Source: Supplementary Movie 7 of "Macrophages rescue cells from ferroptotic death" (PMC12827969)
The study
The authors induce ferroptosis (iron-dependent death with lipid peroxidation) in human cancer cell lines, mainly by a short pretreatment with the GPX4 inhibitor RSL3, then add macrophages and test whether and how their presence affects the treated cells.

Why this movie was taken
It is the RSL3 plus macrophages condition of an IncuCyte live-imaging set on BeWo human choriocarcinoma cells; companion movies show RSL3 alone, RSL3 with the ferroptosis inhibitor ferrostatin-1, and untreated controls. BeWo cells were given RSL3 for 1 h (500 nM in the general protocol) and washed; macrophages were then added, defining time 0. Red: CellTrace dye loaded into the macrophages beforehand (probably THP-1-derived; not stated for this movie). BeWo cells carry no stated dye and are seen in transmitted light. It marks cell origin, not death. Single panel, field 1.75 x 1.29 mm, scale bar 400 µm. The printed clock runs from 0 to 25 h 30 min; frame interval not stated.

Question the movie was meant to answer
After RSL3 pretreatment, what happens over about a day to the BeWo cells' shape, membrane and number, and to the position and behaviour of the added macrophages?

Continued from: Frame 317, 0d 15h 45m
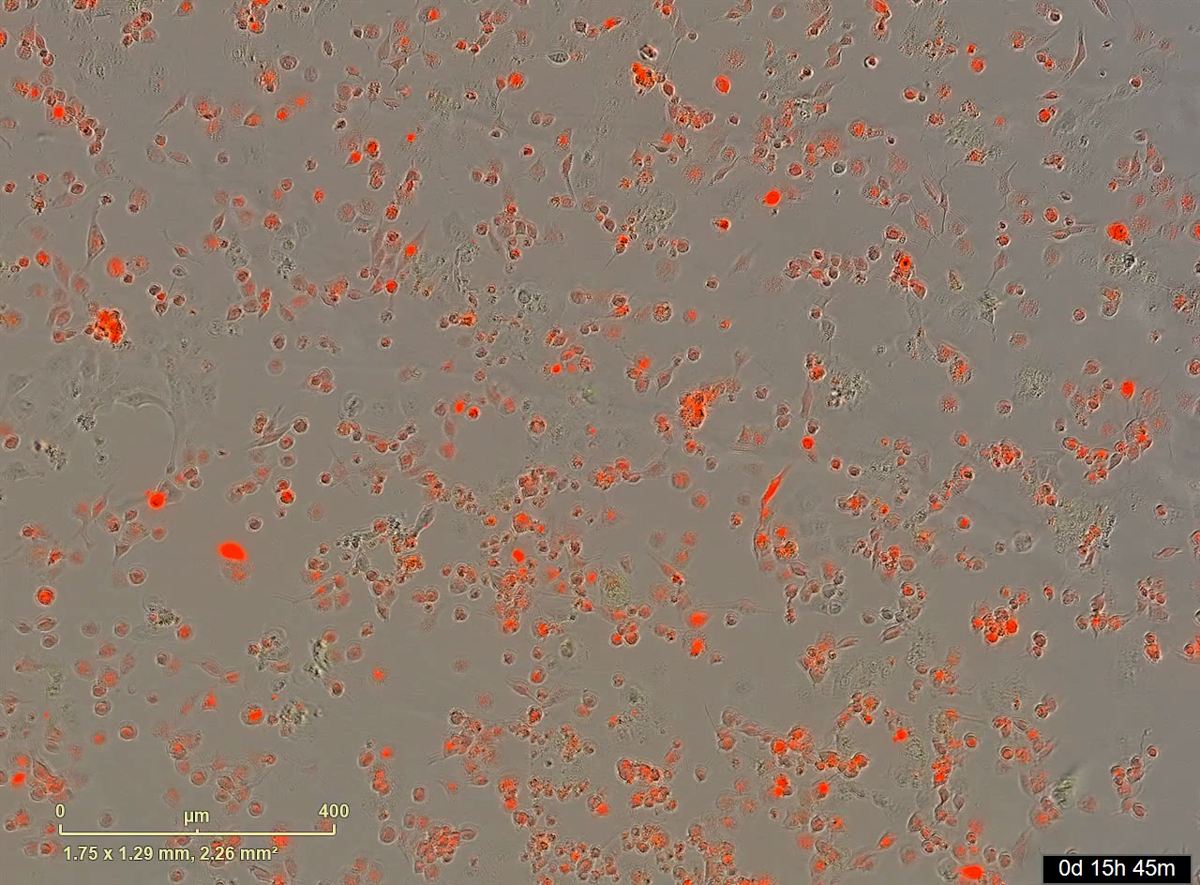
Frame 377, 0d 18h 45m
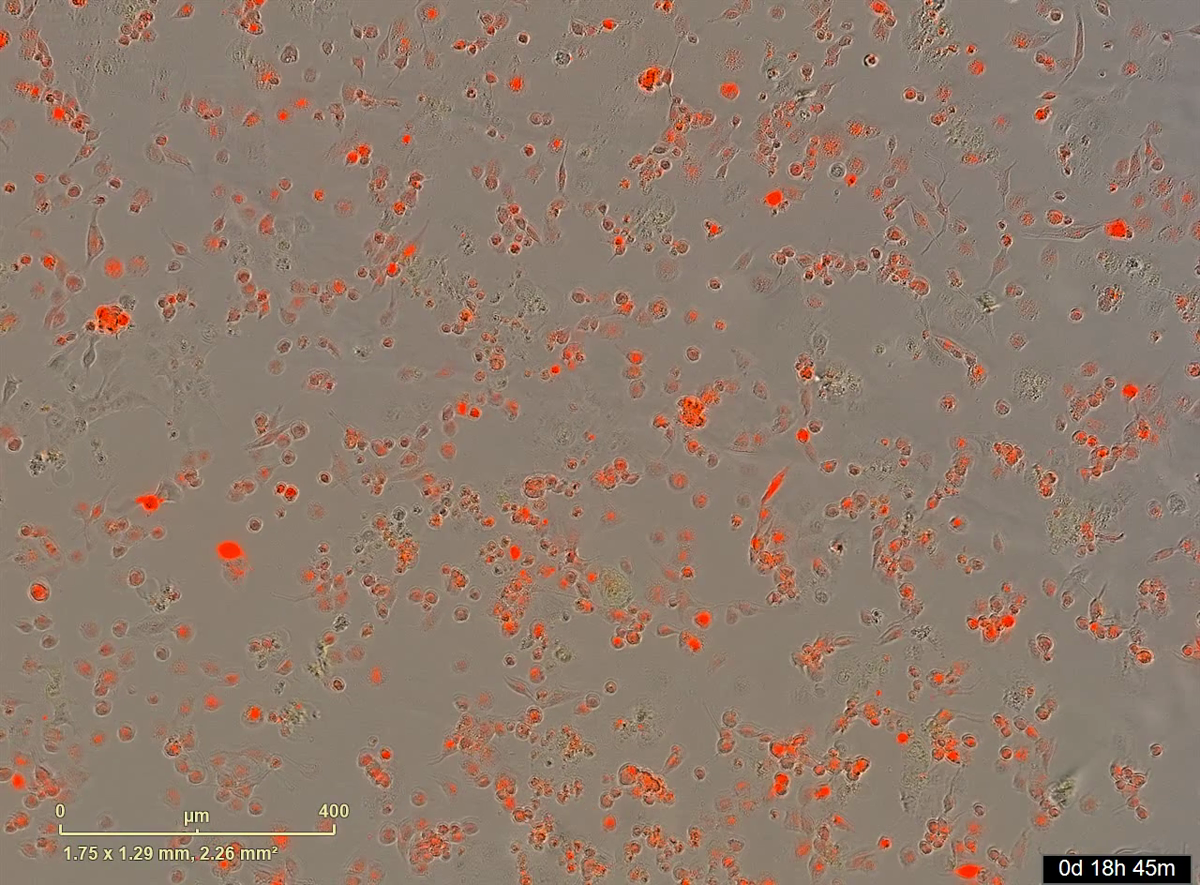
The left BeWo island is losing mechanical continuity. Its strand toward the bright macrophage is still whole at 17 h 15 min but by 18 h 45 min its lower part has gone, leaving a dark remnant at the foot of the arch. The curved edge is fainter yet still traceable, and elongated cells make up what remains of the margin. Probably the lower anchor gave way and some tension was released.

Death continues next to it. A flat BeWo cell below the left side of the bay contracts into a coarse granular ball between 15 h 45 min and 16 h 30 min. By 18 h a thin-walled, clear balloon about 35 µm across stands beside the neighbouring debris, as expected of a swollen cell with a leaky membrane. Other cells left of the bay are pale discs around small dark centres. No labelled macrophage covers them, so this damage does not need engulfment.

Elsewhere, granular BeWo patches largely persist, including the broad one on the right with elongated CellTrace-positive cells across it, so contact has not led to visible clearance in three hours. Macrophages rearrange locally into short chains and clusters, while the bright spindle-shaped cell and the rosette stay put.

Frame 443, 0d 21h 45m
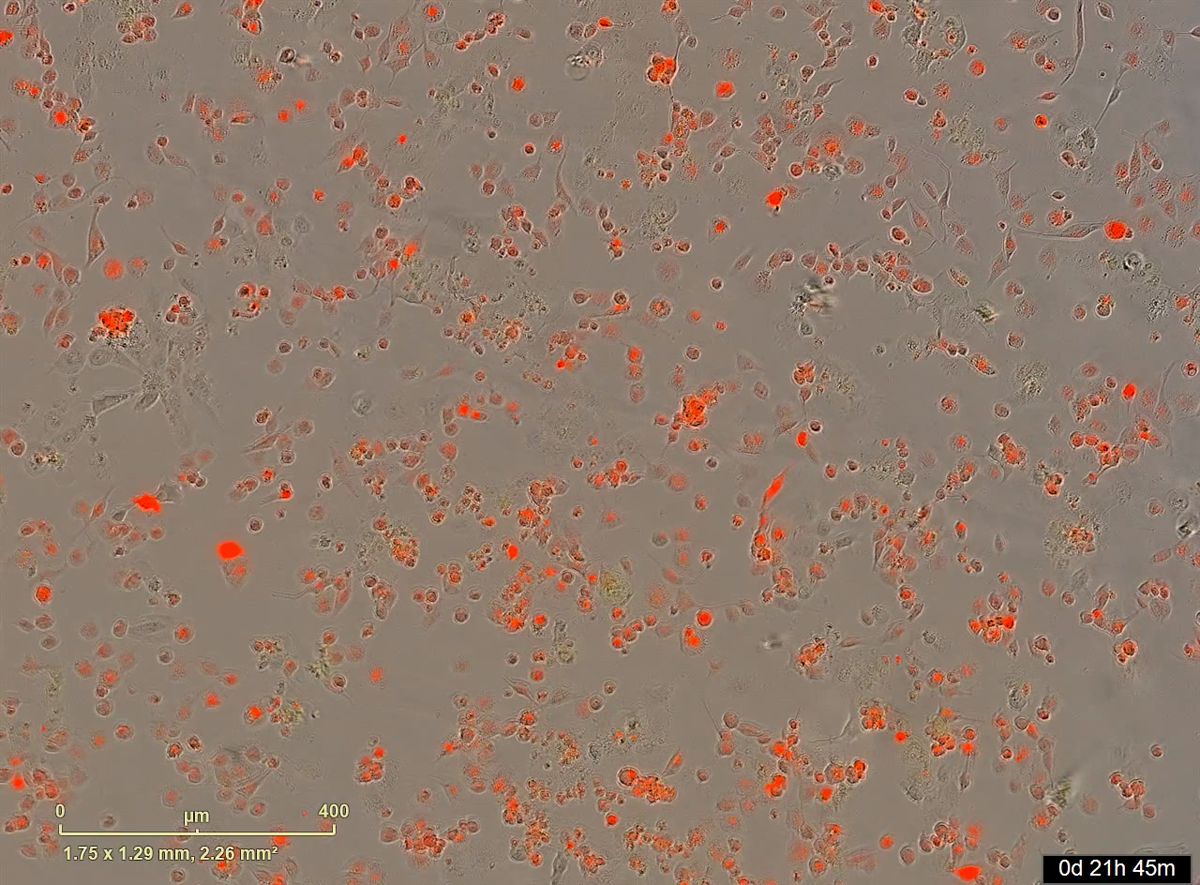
The left BeWo island is contracting into a branched remnant. Its separate cells form an arched strand by 20 h 15 min, and by 21 h 45 min narrow processes radiate from a condensed granular centre. Actomyosin is probably still pulling on the few remaining adhesions, which would need living cells. The macrophage rosette at its upper edge stays put, so the contraction again needs no macrophage influx. In the upper right, another BeWo patch does the same: a flat sheet at 21 h has drawn back by 21 h 45 min into a dark granular mass tethered to a cell by a taut process. That clump formed in place, although others nearby probably drifted in.

Near the upper margin, a dark rounded body puts out a clear balloon between 18 h 45 min and 20 h 15 min, about 35 µm wide, which remains at 21 h 45 min. New cells are still swelling nearly a day after the RSL3 pulse.

On the broad granular patch at the right, CellTrace-positive cells that lay stretched across it gather into a compact group between 20 h 15 min and 21 h, while the granules persist. Macrophages elsewhere bunch together without obvious material beneath them, so clustering may reflect contact between macrophages.

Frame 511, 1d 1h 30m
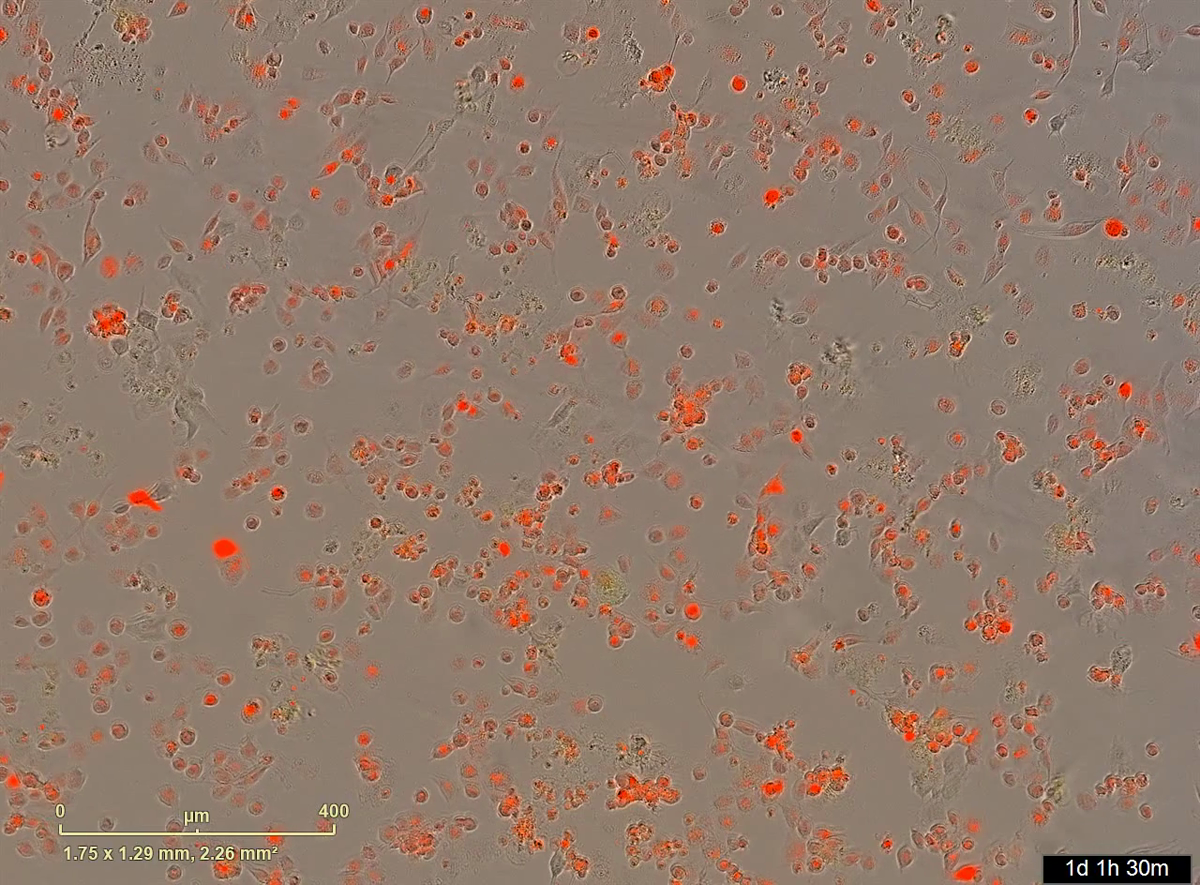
The left BeWo island ends partly dead and partly alive. Its radiating processes lose their order by 22 h 30 min as a coarse granular mass forms at the centre, and pale discs around small dark centres lie to its left. Yet smooth, spread cells with pointed processes remain along its right edge and change shape between 24 h and 25 h 30 min, so they are probably living survivors. In the upper right, cells left by the other retracting sheet also stay spread. One loses the long process that tied it to the granular mass after midnight and keeps its body and remaining processes. These cells lack clear CellTrace signal and arise from BeWo patches, though a weakly labelled macrophage cannot be excluded.

Near the upper margin, the balloon widens to about 40 µm by 23 h 15 min and is still standing at the end.

Macrophages keep remodelling locally. On the broad right-hand patch the compact group stretches again by 22 h 30 min, so its gathering was reversible, and the granules remain. In the lower right, one CellTrace-positive cluster shifts a few tens of micrometres and joins another over granular material, a distance crawling can cover. The long-anchored spindle-shaped cell shortens after midnight, probably by retraction. Contact with BeWo remains is common, visible clearance is not.

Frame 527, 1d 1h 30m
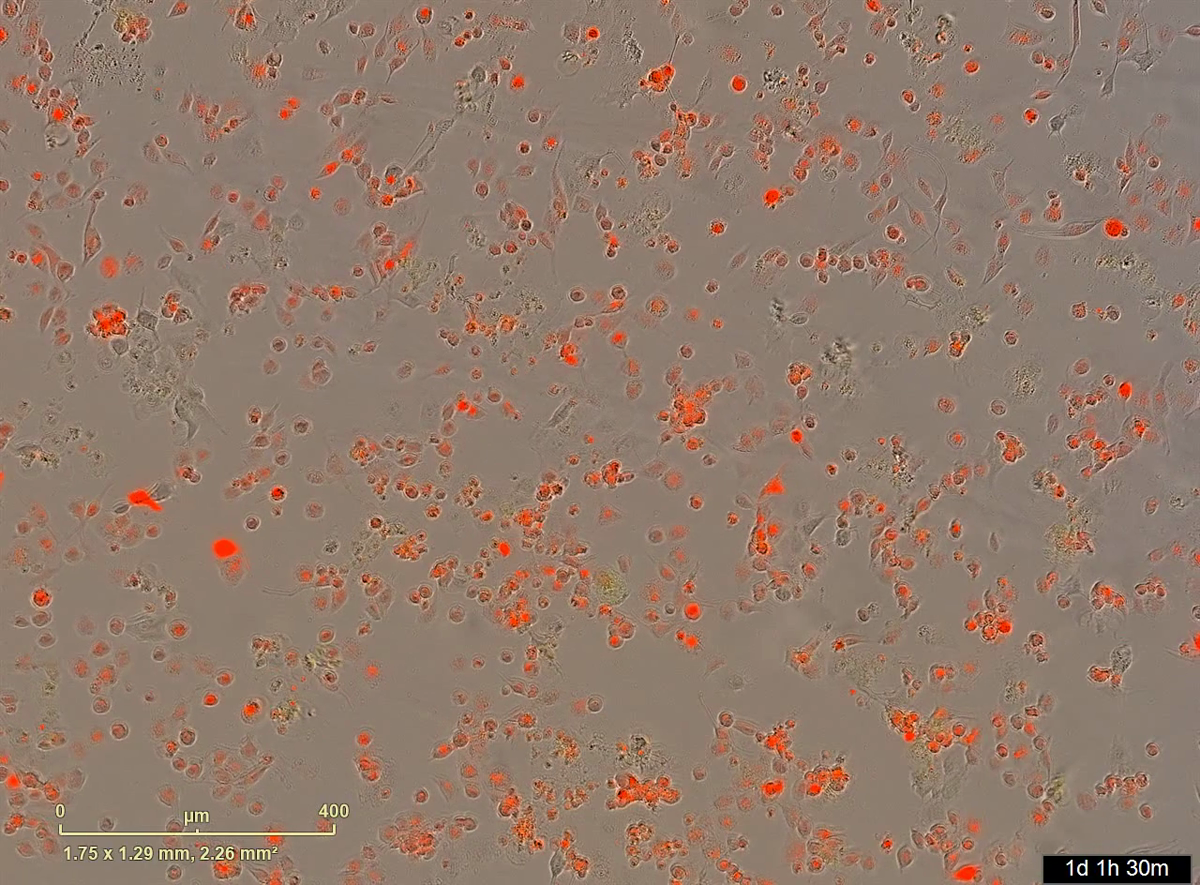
The BeWo cells and macrophages show no change because the clock is still at 1 d 1 h 30 min: the movie is holding its last time point, so no biological time has passed. The stillness therefore cannot be read as macrophages having stopped moving, BeWo injury having levelled off, or granular remains resisting clearance.

The final state stands as already described. CellTrace-positive macrophages remain spread across the dish as round, spindle-shaped and clustered cells, many touching granular BeWo patches that are still present. Whether those patches would later be engulfed, persist or include recovering cells lies beyond this recording.

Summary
BeWo cells need GPX4 to detoxify lipid peroxides. Covalent block by RSL3 can outlast the wash, so membranes may fail hours later. At time 0 most BeWo cells were flat and attached, with round, CellTrace-labelled macrophages scattered among them. Individual BeWo cells then ballooned at very different times. One became a clear sphere by 1 h 30 min and was still there many hours later. One domed by 6 h and collapsed by 9 h 45 min. One swelled until 6 h 45 min and lost its optical density by 7 h 30 min. Others ballooned from about 12 h, 18 h and 20 h. The large left island stayed polygonal past 11 h, opened a curved free edge by 12 h 45 min, and ended as granular remains, pale discs and some spread cells. More macrophages crowded the lower centre between 2 h 15 min and 3 h, probably carried by fluid or plate movement. Afterwards they adhered, elongated and rearranged locally.

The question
Largely answered for BeWo shape, partly for the rest. Rounding, ballooning and apparent membrane failure are visible cell by cell and match ferroptosis in other cells, where nanopores cause osmotic swelling (PMC8167089). No dye here reports permeability or peroxidation. The companion wells help: with RSL3 alone nearly every BeWo cell is a swollen disc by 25 h 30 min, whereas untreated islands expand and many flat cells remain with ferrostatin-1. Sheet retraction is less specific, because curved edges and granular clumps also appear in the untreated macrophage well. Intact-looking BeWo area fell, but cells cannot be counted reliably. Macrophages touched granular patches without clear field-wide recruitment, engulfment or clearance. Some spread, unlabelled cells persist here, more than the very few with RSL3 alone; that is compatible with protection but rests on one field per condition.

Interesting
1. Death was asynchronous, and some probable BeWo cells remained spread at the end. Macrophages might protect them, or larger islands might start out more resistant; contact signalling through Hippo and YAP can either protect or sensitize tumour cells (PMC13669833). Low confidence. Test with matched BeWo densities, several fields, labelled BeWo cells and a permeability dye, with and without macrophages.

2. Granular BeWo remains persisted despite hours of macrophage contact. In other work macrophages, including THP-1 cells, engulf RSL3-treated leukaemia cells, with TLR2 recognising oxidized phosphatidylethanolamine (PMC8185102). Large adherent remains may be harder to take in, or uptake may be too small to see. Moderate confidence in persistence, low in cause. Test with pH-sensitive labelling of BeWo cells and apoptotic BeWo cells as a comparison.

3. Macrophages formed lasting clusters, including the rosette beside the island. Dead BeWo cells are probably not the main cause, because clustering is stronger in the untreated macrophage well: the nearest-neighbour spacing ratio (1 is random) ends near 0.88 there and 1.04 here. RSL3 carry-over or BeWo death may even limit it. Moderate confidence, with one field each. Test with macrophages alone, with and without residual RSL3, and integrin blockade.

